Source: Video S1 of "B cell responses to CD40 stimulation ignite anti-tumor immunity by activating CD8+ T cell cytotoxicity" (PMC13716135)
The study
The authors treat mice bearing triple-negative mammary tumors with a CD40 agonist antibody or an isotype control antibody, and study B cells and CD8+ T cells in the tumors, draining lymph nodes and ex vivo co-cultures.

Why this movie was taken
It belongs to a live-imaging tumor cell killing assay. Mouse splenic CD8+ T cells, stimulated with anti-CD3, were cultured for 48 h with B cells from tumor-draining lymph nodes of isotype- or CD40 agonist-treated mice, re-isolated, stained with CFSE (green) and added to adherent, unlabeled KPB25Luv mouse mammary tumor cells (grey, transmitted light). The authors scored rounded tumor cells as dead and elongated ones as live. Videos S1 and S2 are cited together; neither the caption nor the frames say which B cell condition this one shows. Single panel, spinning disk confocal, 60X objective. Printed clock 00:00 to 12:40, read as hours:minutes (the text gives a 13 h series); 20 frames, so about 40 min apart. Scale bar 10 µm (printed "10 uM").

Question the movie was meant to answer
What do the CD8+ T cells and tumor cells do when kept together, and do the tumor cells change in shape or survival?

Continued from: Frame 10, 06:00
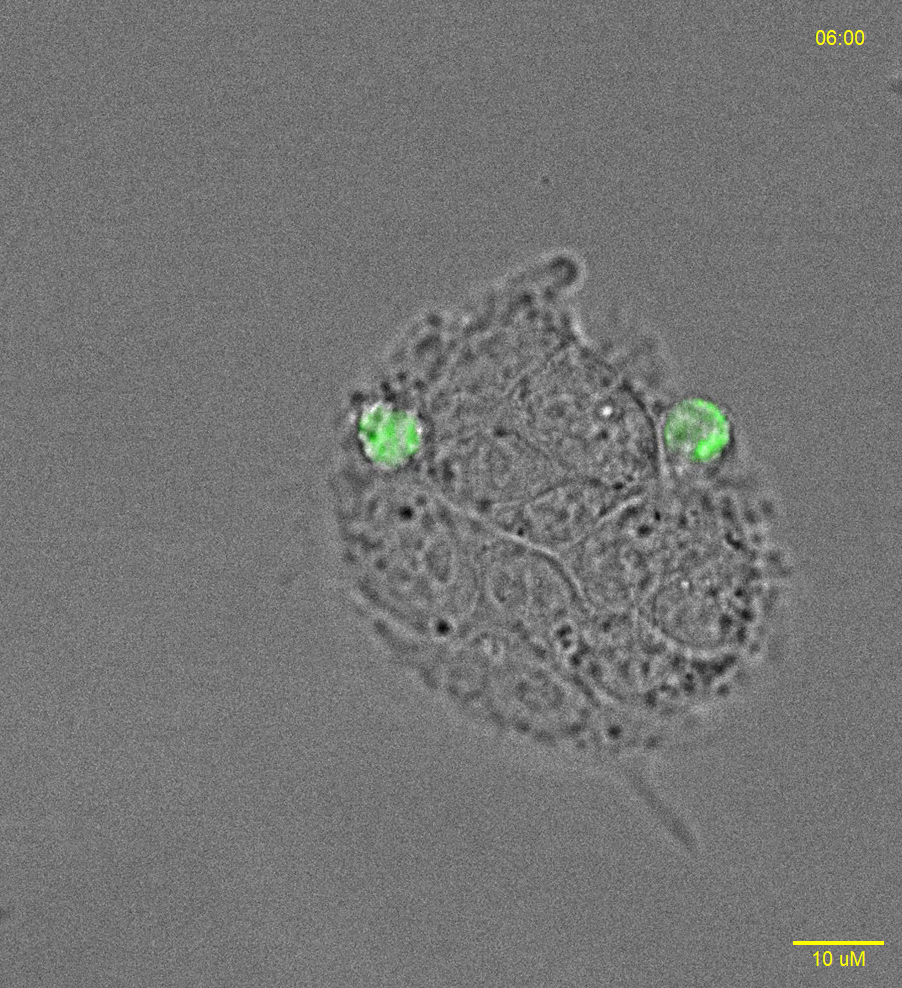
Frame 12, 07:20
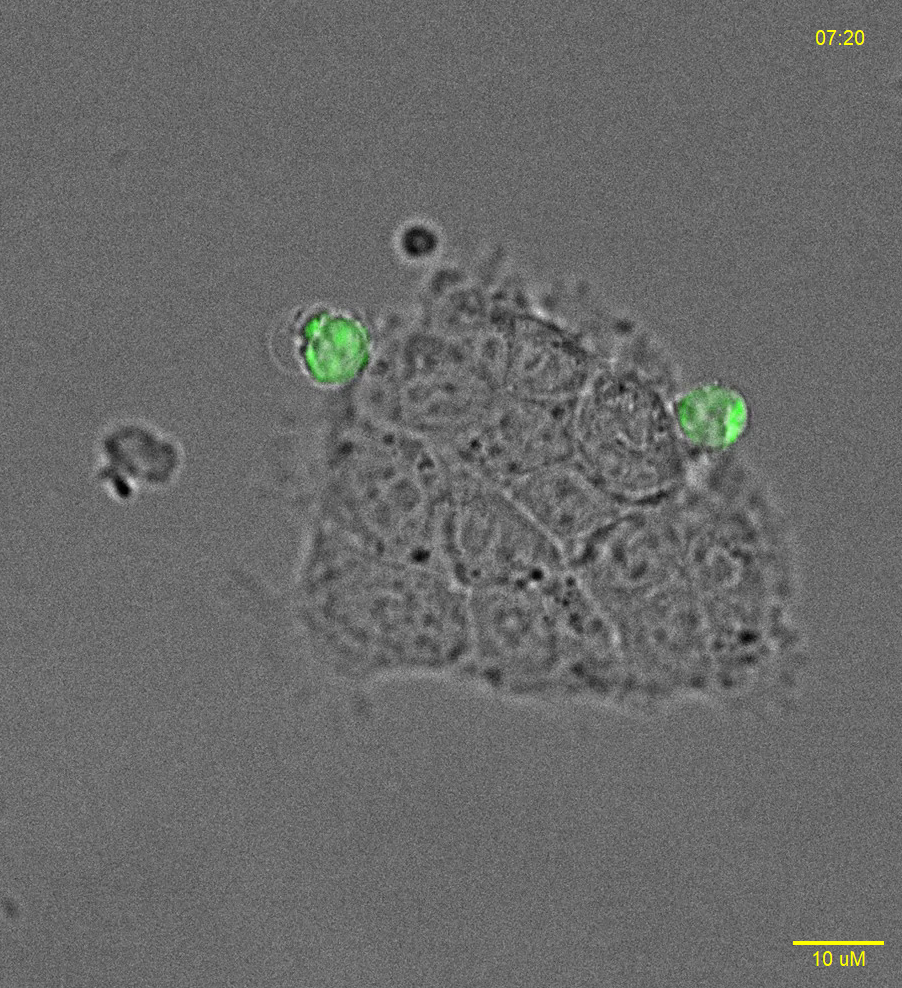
The tumor cells beside the flank T cell are contracting and bulging, but none meets the rounding criterion for death. By 06:40 one had pulled up into a smooth dome at the upper margin. That margin has since flattened behind a thin lamella, while an oval cell about 11 by 14 µm, the same one or its neighbor, now stands out beside the T cell with a sharp, dark border. It stays within the sheet. Cortical contraction is the simplest cause, but early mitotic rounding or injury is possible, and contact with a still-round T cell cannot decide.

Elsewhere the island remodels normally: its lower edge has pulled in about 5 µm, while the lower corner opposite the flank has spread about 7 µm.

The other T cell lost most of its visible CFSE at 06:40, when it lay well inside the sheet with a refractile rim, then appeared bright again about 10 µm away at the margin, with a pale outer balloon that may be a bleb or an attached ghost. If it is one cell, the epithelium had lifted it out of the confocal plane, as it probably did the flank T cell, and the dimming does not mean death.

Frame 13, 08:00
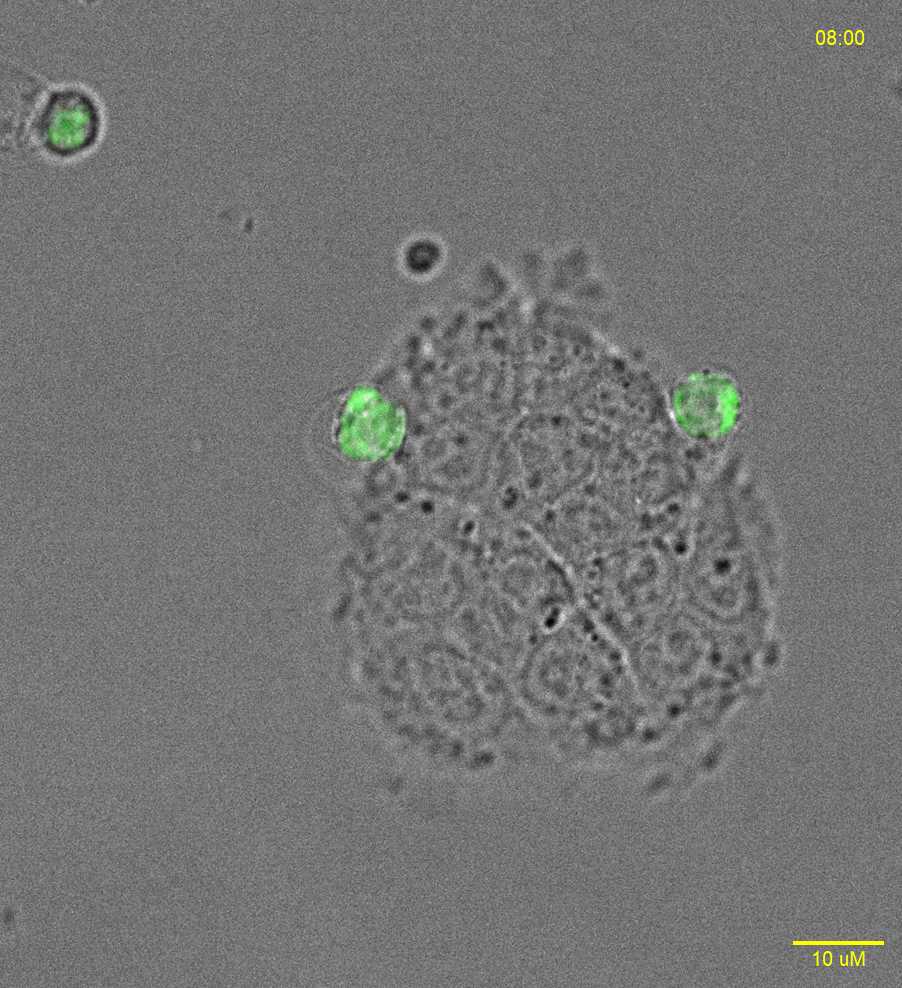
The tumor cell that had bulged beside the flank T cell has flattened again, so its contraction was reversible and not a commitment to death. Its sharp, dark border has gone and flat epithelium fills the site. No clear pair of daughter cells is visible, so transient cortical tension fits better than mitosis, though a division completed between frames could be missed. The flank T cell, still round and CFSE-bright, has stayed beside it, so this contact of at least 40 min has not visibly injured the target.

The tumor cells have also spread the lower edge outward by about 8-10 µm, while the side opposite the flank has pulled in about 4 µm. A long, straight junction inside the island has persisted but shifted 3-4 µm, so the sheet is moving as a connected unit.

The other T cell has moved about 9 µm along the margin, by crawling or being carried, and its outer balloon has faded. A dim, dark-rimmed labeled cell has appeared far from the island, possibly dying or out of focus.

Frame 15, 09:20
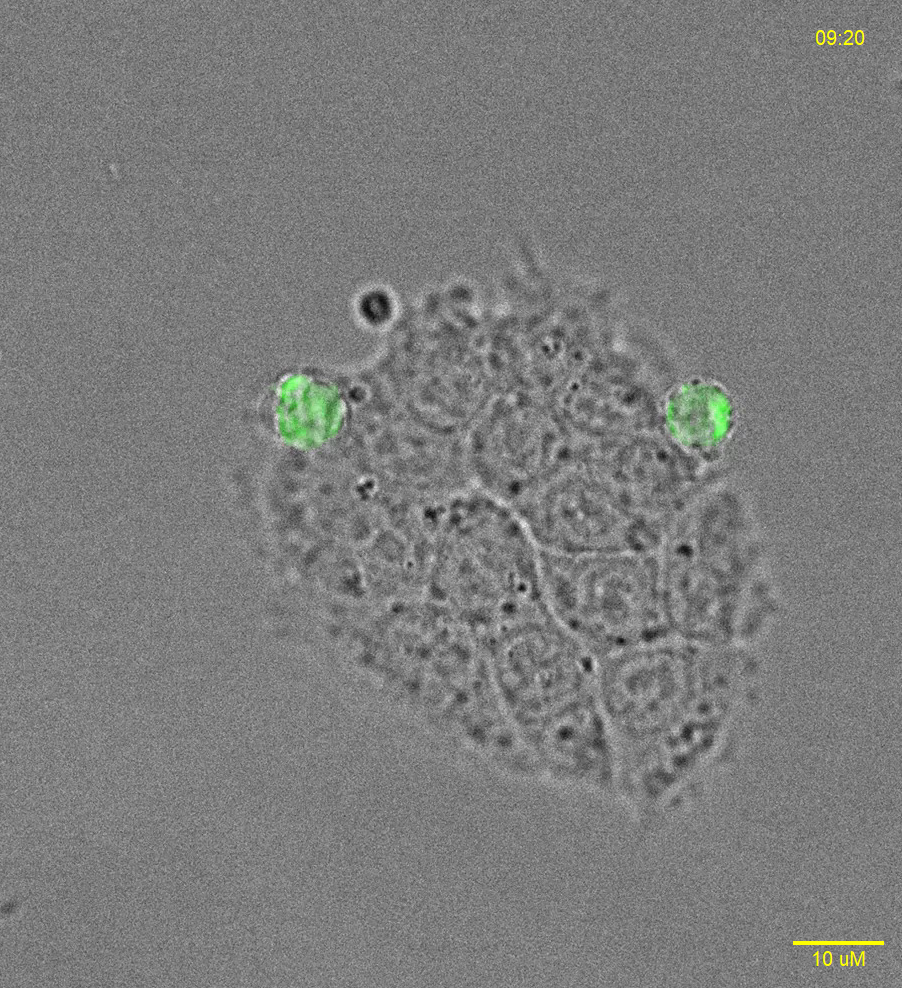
The tumor cells have stayed alive through about two hours beside the flank T cell (since 07:20), so proximity alone has not triggered killing. That T cell is still round and CFSE-bright and has moved only 1-2 µm overall, without visibly flattening, while neighboring tumor cells remain flat with visible nuclei.

The tumor sheet is remodeling vigorously. The side opposite the flank first formed a straight, taut edge, then spread about 8-10 µm by 09:20, while the adjoining lower margin retracted 5-8 µm into a diagonal. Borders between interior cells have sharpened, and the long junction has curved, which suggests redistributed actomyosin tension or cell height; focus may add to the sharpness.

The other T cell moved about 7 µm outward during that spreading, so the epithelium probably carried or pushed it. Its pale balloon was plain again at 08:40, so its earlier fading was not loss. The dim distant cell has left the field, consistent with weak attachment.

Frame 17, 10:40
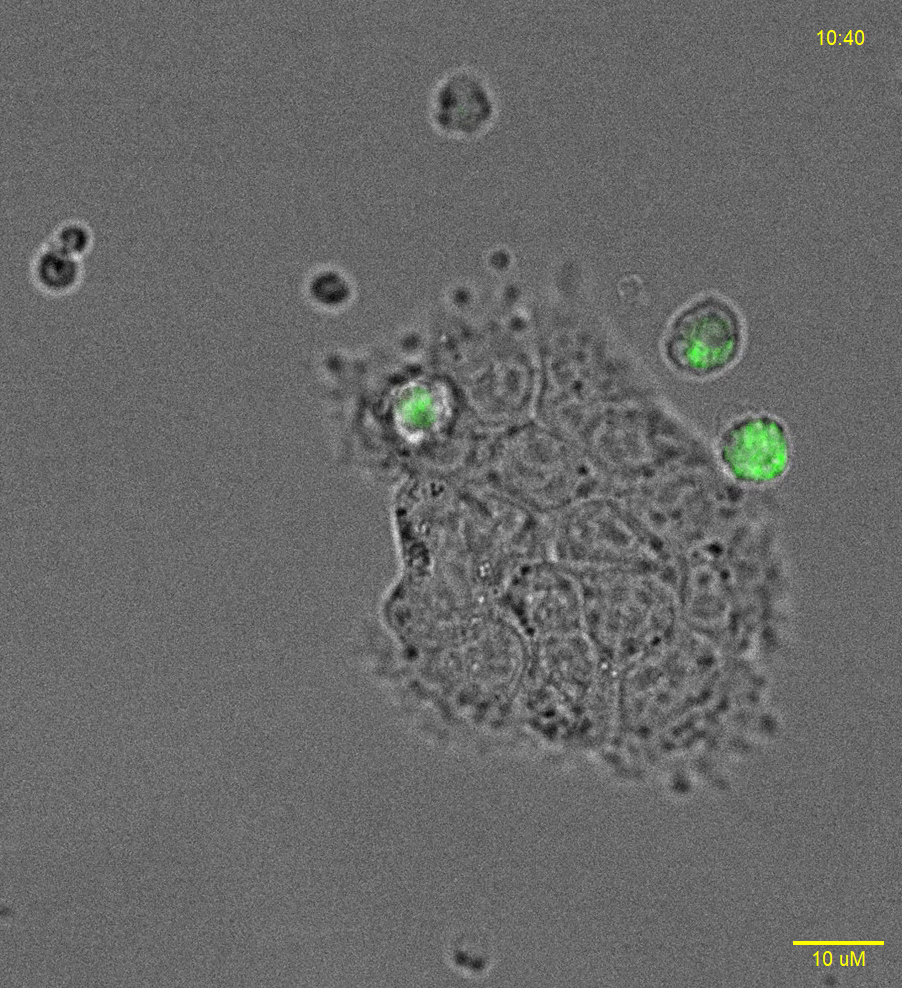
The tumor cells opposite the flank have contracted strongly but remain joined. After partly pulling in by 10:00, that side lost several more micrometers by 10:40, about 14 µm in all, ending in a sharp, notched border. This suggests adhesions let go under actomyosin tension. One interior cell drew up at 10:00 into a bright-edged, nearly round outline about 13 µm across, then lost that outline by 10:40. Transient contraction is likely; division is possible, but the small cells now there may be its neighbors. No tumor cell has clearly died.

The T cell that had the balloon is again riding on the epithelium. Tumor lamella had extended past it by 10:00, and it now shows a CFSE core of about 5 µm inside a lobed, refractile rim. It made the same change when it lay over the sheet at 04:00 and 06:40 and then brightened again, so height above the confocal plane is the likelier cause, although the lobes could be blebs of a dying cell. The flank T cell stays round and bright and has shifted about 7 µm outward with the margin. A second, patchily labeled cell has arrived nearby, without touching the island; a faintly labeled one lies farther off.

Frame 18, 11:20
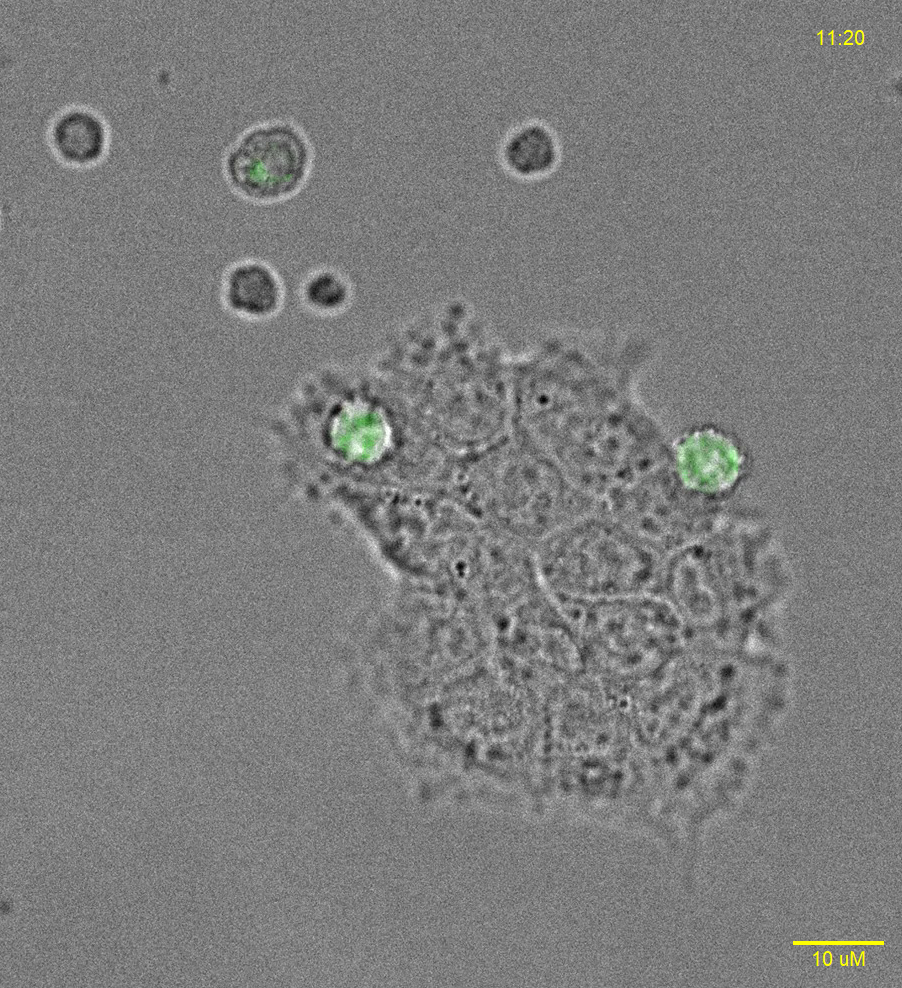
The T cell riding on the epithelium looks intact. Its CFSE fills most of a round body about 7 µm across, and the lobes around it have gone, although it keeps a refractile rim, as expected while it sits above the sheet. That supports a focus effect, not death, for the small core at 10:40, though an attached ghost may also have come away or another cell replaced it. It lies about 7 µm farther out, where tumor lamella has spread a similar distance, so it was probably carried along.

The tumor cells have reversed much of their contraction. The notched edge has smoothed into a taut diagonal above fresh lamella, and the lower edge has advanced about 6-8 µm, with a thin fiber at its corner. The upper flank has pulled in, and the flank T cell has shifted about 5 µm inward with it, still round; its paler CFSE may reflect focus.

The small interior cells have blended back among flat neighbors, leaving division unresolved. No tumor cell has rounded up. The patchily labeled cell near the flank has gone, consistent with weak attachment.

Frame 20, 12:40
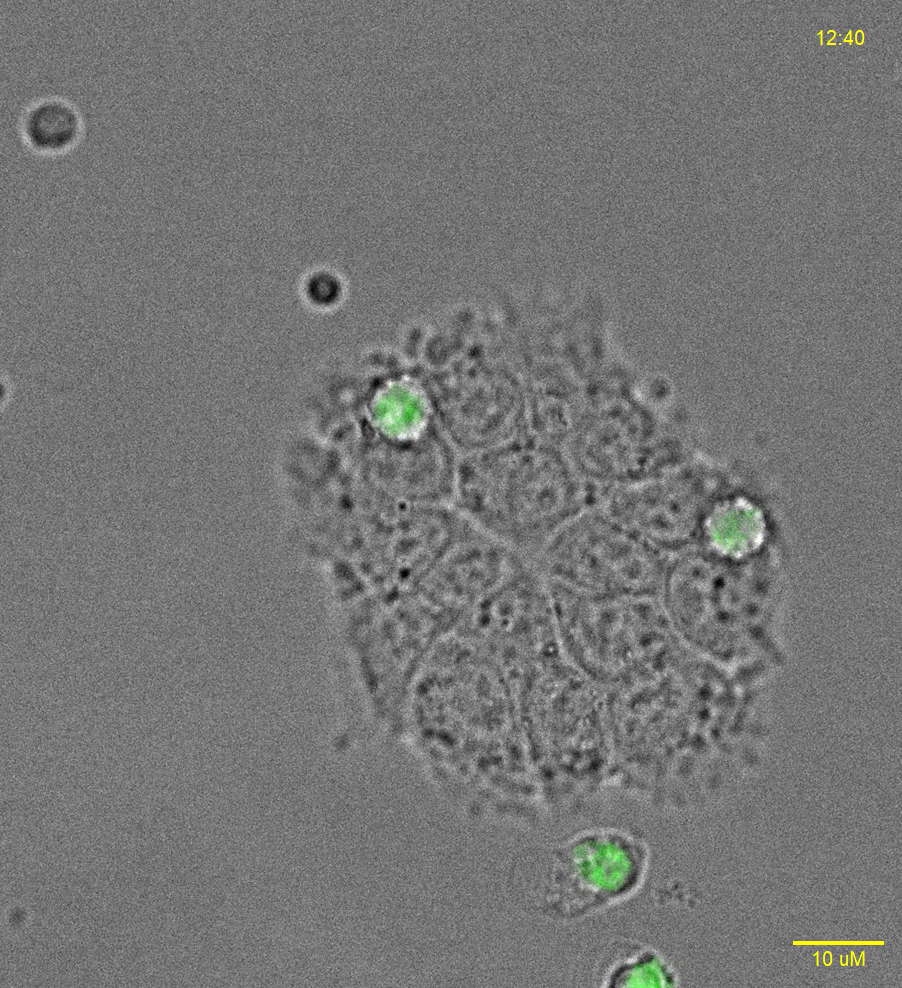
The tumor island ends the recording intact, so this field gives no clear evidence of killing. Its cells filled the former notch by spreading about 5-8 µm, withdrew the lower corner's fiber, and now form a compact sheet with continuous borders and visible nuclei. Roughly a dozen cells can be outlined, more than the eight to ten I estimated at the start but about as many as could be made out at 02:40, so sharper borders probably explain most of the difference and division is not shown.

Both T cells beside the tumor remain round and labeled. The flank cell stayed put until 12:00, then moved about 8 µm along the margin and now lies over spread epithelium, paler and with a refractile rim, as these T cells look when they ride on the sheet; the other shifted about 5 µm inward. Tumor cell movement probably carried both, and neither flattens into a synapse-like shape.

Two CFSE-bright cells have newly arrived below the island. The nearer, about 2 µm from it, has a label-poor, granular skirt on one side, either a crawling T cell's lamella or a dying cell's swollen membrane. Whether it would engage the tumor is unknown, and one field cannot reveal the B cell condition.

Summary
Activated CD8+ T cells kill by gripping a target and delivering perforin and granzymes or death-receptor signals, whereas an adherent tumor epithelium holds its shape through junctions, substrate adhesion and actomyosin tension. This movie mainly shows the second system at work. The tumor island stayed joined from 00:00 to 12:40 while its margins repeatedly contracted and respread by about 5-14 µm, as at 03:20-04:40 and 10:00-11:20. Single cells bulged at 05:20, 07:20 and 10:00, then flattened within about 40 min.

A T cell of about 10 µm lost most of its CFSE by 00:40, and fragmented or dim cells followed, so some effectors probably died. From 02:40 or 03:20, two round T cells, if each is one cell throughout, stayed beside or over the island to the end. Each dimmed and gained a refractile rim when it rode onto the sheet, as at 05:20, 06:40 and 10:40, then brightened again, so dimming there was probably height above the confocal plane, not death. The island's movements probably carried both. Two more labeled cells arrived by 12:40.

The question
The movie answers the question partly. The T cells touch or lie close to the tumor cells for hours, yet remain round without visibly flattening into a synapse (09:20, 12:40). The tumor cells change shape reversibly, and none clearly meets the rounding criterion for death; the final sheet has continuous borders and nuclei. The one candidate death, at 05:20, is better explained by the flank T cell resting on bulging tumor cells that were flat again at 06:00, although a cell lost between frames is possible. The companion Video S2 shows what death looks like in this assay: spread tumor cells round up by about 06:00, blister by 07:20 and stay that way. T cells there are also mostly round, so a round shape does not rule out killing. One field with few T cells, no death marker and no known B cell condition cannot show how B cells affect killing.

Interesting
1. T cells stay close for hours without visible lasting injury to their neighbors. Target recognition may be weak, or the T cells may be inactive or too few: about 2-3 labeled objects are in view per frame here against about 7 in Video S2, and melanoma cells repair sublethal hits and survive when T cell density is low [PMC8410835]. I am fairly sure of the proximity, unsure of the cause. Matched T cell numbers, calcium and granule reporters, a caspase dye, and antigen-specific T cells as positive control would test it.

2. The island cycles between contraction and spreading and seems to carry T cells with it. This could be ordinary epithelial behavior, or a response to T cells or their cytokines, including recovery from sublethal damage. I am confident of the cycling, less so of passive carriage. Tumor-only wells, myosin inhibition and faster volumetric imaging would separate these.

3. A T cell's visible CFSE depends on where it sits. The flank cell went from bright to undetectable at 05:20 and, if it is the same cell, back to bright at 06:00, so loss of label cannot be scored as T cell death here. I am fairly confident. Imaging a z-stack with a viability dye would test it, and a tumor nuclear reporter would settle whether any tumor cells divided.

